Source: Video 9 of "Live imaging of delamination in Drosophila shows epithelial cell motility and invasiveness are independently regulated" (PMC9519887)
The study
The authors film egg chambers dissected from Drosophila ovaries and kept in culture, to learn what border cells, which come from the follicle-cell layer around the germline, need in order to leave that layer (delamination). They compare wild-type cells with genetically altered ones.

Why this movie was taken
It is a reconstruction experiment. slbo-gal4 drives a dominant-negative Domeless receptor (lacking its cytoplasmic domain, to block JAK/STAT signalling), together with E-cadherin (UAS-shg) and GFP, in the cells of the border-cell region. Top panel: GFP in green and, in magenta, apparently the membrane dye FM4-64 that was in the medium. Bottom panel: apparently the GFP channel alone, in grey. Nuclei show as areas without GFP. Anterior is left. Confocal, 63x objective, sections 2.5 µm apart, one time point every 2 min for 2 h; the clock runs from 0 to 120 min. No scale bar.

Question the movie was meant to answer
When E-cadherin is expressed in JAK/STAT-inhibited cells, what happens, if anything, to their shape, outline and position over two hours?

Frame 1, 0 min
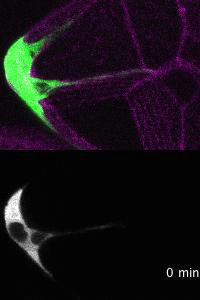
The anterior tip of an egg chamber is caught before delamination: the GFP-expressing follicle cells still cap the germline, but already send processes among the large nurse cells outlined by the membrane dye. In normal chambers, two polar cells at this tip secrete Unpaired, which acts through Domeless to activate JAK/STAT in neighbouring follicle cells (PMC4938652). These switch on slbo, become border cells, gather around the polar cells, detach and crawl between nurse cells toward the oocyte. E-cadherin, which rises in border cells, holds the cluster together and provides grip on nurse cells.

Here truncated Domeless should blunt that signal, while added E-cadherin tests whether adhesion can restore part of the lost behaviour.

The cells form a flattened crescent with tapering ends, rather than a compact cluster. One slender process follows the nurse-cell interface, and its faint GFP-positive end already reaches the junction where the next nurse cell begins; a shorter one extends along the upper nurse cell. So these cells can at least make or keep extensions. Two GFP-poor ovals probably mark nuclei, one in the crescent and one at the base of the long process, where the cell body bulges inward; an unlabelled polar cell is possible for either. A single frame cannot show whether the process is growing, pulling or merely anchored.

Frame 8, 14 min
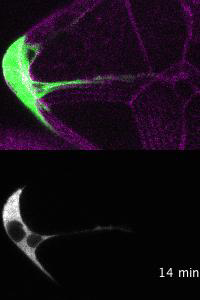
The cells stay anchored in the anterior epithelium while GFP redistributes along their protrusions; there is no sign of delamination. The long process persists, and GFP-rich cytoplasm reaches farther along its proximal part from about 8 min, while a small swelling appears a little past its midpoint by 14 min. This could be cytoplasm or actin-driven membrane moving along it, or the thin process shifting through focus. In the GFP-only panel the visible end extends by roughly a seventh of the process length, more than the small shift of the neighbouring nurse-cell junction. But in the combined panel the faint end was at that junction from the start and goes no farther, so an existing process is probably becoming more visible rather than growing. The cell body has not been drawn inward behind it.

The shorter upper process fades by 8 min, leaving a stubby bulge around a GFP-poor space, perhaps a nucleus; only a faint distal trace is visible at 14 min. Retraction or movement out of plane would fit.

The crescent and its two GFP-poor ovals barely change. So far, added E-cadherin coincides with a durable contact between nurse cells, but not with rounding up or release; probably pulling force is insufficient or the epithelial attachments still hold.

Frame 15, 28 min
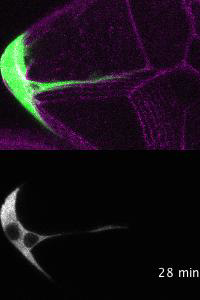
The cells remain attached at the anterior tip, and their added E-cadherin still coincides with a stable hold on the germline rather than release. The long process persists between nurse cells. Its tip lies slightly closer to the anterior, but the crescent and nearby nurse-cell junctions shift the same way, so there is no clear extension or retraction. The distal swelling stays at roughly the same place, briefly looking broken at 20 min and continuous again by 24 min. That weakens my earlier idea of cytoplasm travelling along the process and favours a thin, anchored process slipping through focus.

The upper bulge loses its rimmed, GFP-poor space by 18 min, leaving a ragged fringe, through withdrawal or movement out of plane. The larger oval in the crescent looks smaller, as a nucleus would if cut at another level.

The cell body still does not round up or follow its process inward; probably the epithelial attachments outweigh any pull along it.

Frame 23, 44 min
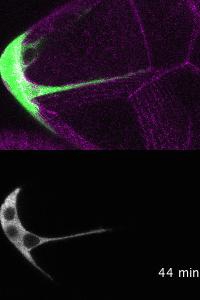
The cells stay embedded in the anterior epithelium, still spread as a crescent, and most of what changes suggests a slow drift through the optical section rather than delamination. A third GFP-poor oval, probably another nucleus, emerges in the upper crescent by 38 min as the one below it blurs. The crescent therefore probably contains several cells that remain side by side instead of rounding into a cluster. The rimmed space in the upper bulge also returns from about 34 min, and a faint GFP trace reappears farther along the upper nurse cell, so the earlier fading was more likely movement out of plane than retraction.

The long process becomes straighter and more evenly filled near its base, while its distal swelling and tip dim. Tension or cytoplasm shifting toward the cell body could contribute, but so could tilting through focus. GFP still reaches almost to the nurse-cell junction, so retraction is not established. The nucleus-like oval at its base looks slightly longer, yet stays put: any pull has not drawn the cell body inward.

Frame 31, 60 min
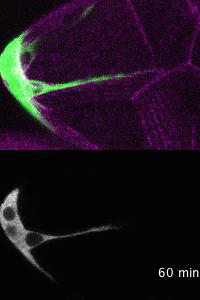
Halfway through the recording, the cells still hold their place in the epithelium and their grip on the germline, without delaminating. The crescent keeps its tapered ends and has not rounded up into a cluster.

The long process stays attached along the nurse-cell interface. GFP fills its distal part more fully at 58-60 min than at 44 min, but how far that filling reaches rises and falls in between, and the nurse-cell junctions shift the same way, so net growth is not established. This refilling also argues against lasting retraction after the earlier dimming. The nucleus-like oval at its base becomes rounder and clearer, and lies only slightly farther inward, within the back-and-forth of the interval; a changing optical level could explain this.

A GFP patch along the upper nurse cell brightens by 46-50 min and persists. It may be the far end of the upper process, though a separate slbo-expressing follicle cell is possible, since the link to the bulge is faint.

Added E-cadherin probably supports adhesion at both surfaces, giving grip without release.

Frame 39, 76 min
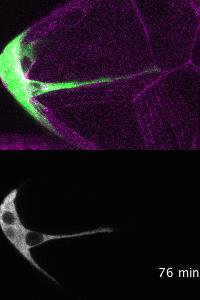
The cells still do not delaminate: the crescent remains fixed in the anterior epithelium, and the nucleus-like oval at the base of the long process stays put. Rather than rounding up, the crescent keeps both tapered ends. From about 68 min a faint thread again trails from the upper one, much as it did around 20-36 min, and the lower one can be followed slightly farther, through slight spreading along the epithelium or a changed optical section.

The long process keeps its hold between the nurse cells. Its bright GFP filling stops a little shorter than at 60 min, but between about 64 and 70 min a faint trace and a small swelling appear at the first nurse-cell junction, which has hardly moved. GFP was already seen at this junction in the opening minutes, so this is more likely the far end returning to focus or refilling than a first arrival, and the dimming beyond the bright part need not mean retraction.

The GFP patch along the upper nurse cell, which I called persistent, fades by about 68 min while the bulge remains. That favours a separate follicle cell leaving focus, though it does not exclude a process.

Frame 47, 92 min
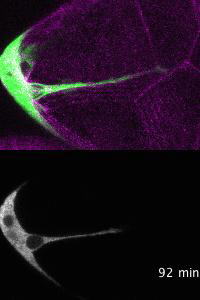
The cells still don't delaminate, but the long process is fuller and its far end begins to creep onward. GFP-rich cytoplasm fills more of it from about 82-86 min and still does at 92 min, lengthening the bright part by roughly a fifth, whereas the nurse-cell junctions shift far less; tissue drift cannot account for that. Since the faint distal trace already reached this region at 76 min, the refilling is better read as thickening of an existing process, or more of it lying in focus. The terminal swelling, however, moves just past the first nurse-cell junction by 92 min, by a little more than the junction itself shifts, so slow outgrowth or sliding along the interface is possible. The end of the bright part forks and flares at 80-84 min and is smooth again by 86 min, and a faint fringe appears near the base at 90-92 min, possibly brief membrane ruffling.

The nucleus-like oval at the process base does not advance, so any traction is still not moving the cell body. The lower oval in the crescent blurs away and returns by 90 min, and the upper one shrinks, which fits drift through focus. The crescent keeps its tapered ends. Whether the grip itself changes cannot be seen; epithelial attachment or inadequate JAK/STAT-dependent remodelling probably prevents release.

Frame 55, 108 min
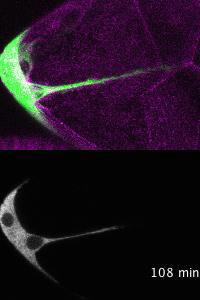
The long process is still active at its edge, but this activity does not become migration. Near the end of its brightly filled part, GFP spreads into a ragged fan at 98 min, in both panels, shrinks to a small peak by 100-102 min and is nearly gone by 106 min. Coming after the similar flare at 80-84 min, this favours repeated brief ruffling, probably driven by actin, though a quick sideways shift during scanning could contribute. The fan leaves no lasting extension, and the bright filling recedes again toward the cell body in the combined panel.

The terminal swelling brightens to about 100 min and keeps its place just past the first nurse-cell junction, moving slightly farther from the cell body roughly in step with that junction. By 106-108 min the process lies straighter and a fainter GFP trace joins its filled part almost unbroken to the swelling, so the far contact persists while the filling behind it changes; straightening could reflect tension or a flatter path through the optical section. The nucleus-like oval at its base does not move inward.

In the crescent, the upper oval enlarges as the lower one disappears, again fitting focal drift. The cells remain spread and undetached: added E-cadherin may help them keep hold of nurse cells, but protrusion and grip together are not producing release.

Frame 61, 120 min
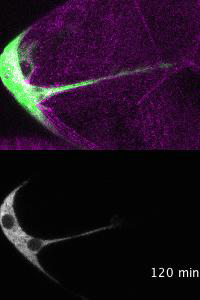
The cells finish the two hours undetached: they stay in the anterior epithelium as a flattened crescent with tapered ends, while the long process stays between the nurse cells with a restless edge. A small tuft appears beside its proximal part at 112-114 min. In the GFP-only panel, its end forms a small peak at 118 min and a faint, ragged loop by 120 min. This resembles the earlier flares and probably reflects actin-driven ruffling, but the combined panel shows no clear matching flare, so the two may not show the same optical section. The terminal swelling at the first nurse-cell junction brightens by 120 min and barely advances, which fits a persistent contact better than fresh outgrowth.

The oval at the process base becomes smaller and rounder, as a nucleus cut at another level would, but does not move inward, so any pull still fails to bring the cell body along. Added E-cadherin therefore does not restore rounding or release here within this window. In the paper's film of JAK/STAT-inhibited cells without it (Supplementary Video 2, one hour), a similar crescent sends no GFP process between the nurse cells, so E-cadherin probably supports the process itself; remaining epithelial attachments or missing STAT-dependent targets could explain the failure to leave.

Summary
In normal egg chambers, polar cells secrete Unpaired, which activates JAK/STAT through Domeless (PMC4938652); neighbouring follicle cells become border cells, cluster and detach, using E-cadherin for cohesion and for grip on nurse cells. Here the receptor is blocked and E-cadherin added. The GFP-expressing cells begin as a flattened crescent in the anterior epithelium, with one long process already reaching the first nurse-cell junction (0 min), and end in much the same place and form (120 min). The process persists throughout. Its far end dims at about 28-60 min, reappears as a small swelling at the junction from about 64-70 min, and then creeps just past it. Its bright filling advances and recedes, and its end flares briefly at 80-84, 98 and 118-120 min. The nucleus-like oval at its base never advances. Other ovals appear and fade in the crescent, mostly through focal drift. These cells can therefore maintain a protrusion and contact with the germline, but do not convert them into release, probably because epithelial attachments hold or other STAT-dependent changes are missing.

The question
Over two hours the cells neither round up nor delaminate. Their outline stays a crescent with tapered ends (0, 28, 60, 92 and 120 min), although its anterior face drifts to the edge of the field. The long process stays extended. From base to tip it becomes about a fifth longer, but the nearest nurse-cell junction moves away from the cell body by nearly as much, so most of this is keeping pace with the germline. Only between about 68 and 116 min does the tip outrun that junction, by roughly a tenth of the process length, and oblique movement through focus could contribute. The shorter upper process varies with focus. The cell bodies keep their place. In the paper's film of JAK/STAT-inhibited cells without added E-cadherin (Supplementary Video 2, 60 min), a similar crescent stays put but shows no process, whereas wild-type cells (Supplementary Video 1) cluster, protrude and move inward within two hours. E-cadherin thus appears to restore the extension but not clustering or departure. Each film shows one chamber, the process here already exists at 0 min, and slower or later effects would be missed.

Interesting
First, a process spanning a nurse cell persists for two hours, its end staying at a nurse-cell junction that moves away, without its nucleus-like oval moving inward. Protrusion and grip may be separable from detachment. I am confident of the persistence, but not that the process pulls. Laser-cutting it and measuring recoil, or cutting the epithelial attachments, would test this. Supplementary Video 10 shows a shorter, broader extension without delamination when Slbo rather than E-cadherin is added, so extension may not be peculiar to E-cadherin.

Second, the end of the filled part flares repeatedly, at 80-84, 98 and 118-120 min, and smaller tufts appear near the base at about 90-92 and 112-114 min, without lasting extension. This may be Rac-driven actin ruffling that fails to stabilise. Confidence is low to moderate: the 98 min flare appears in both panels, but scanning shifts could contribute and the last has no clear match in the combined panel. Faster, finely sectioned imaging of LifeAct, with Rac inhibition, would help.

Third, the crescent's tapered ends can be followed slightly farther along the epithelium late on (from about 68-92 min), though the upper one reached nearly as far at 20-36 min. The cells may be flattening toward a squamous, stretched-cell-like form, which elsewhere is driven by nurse-cell growth (PMC7703951). Confidence is low, since focal drift could explain it. Full three-dimensional outlines and fate markers, compared with dominant-negative Domeless alone, would decide.

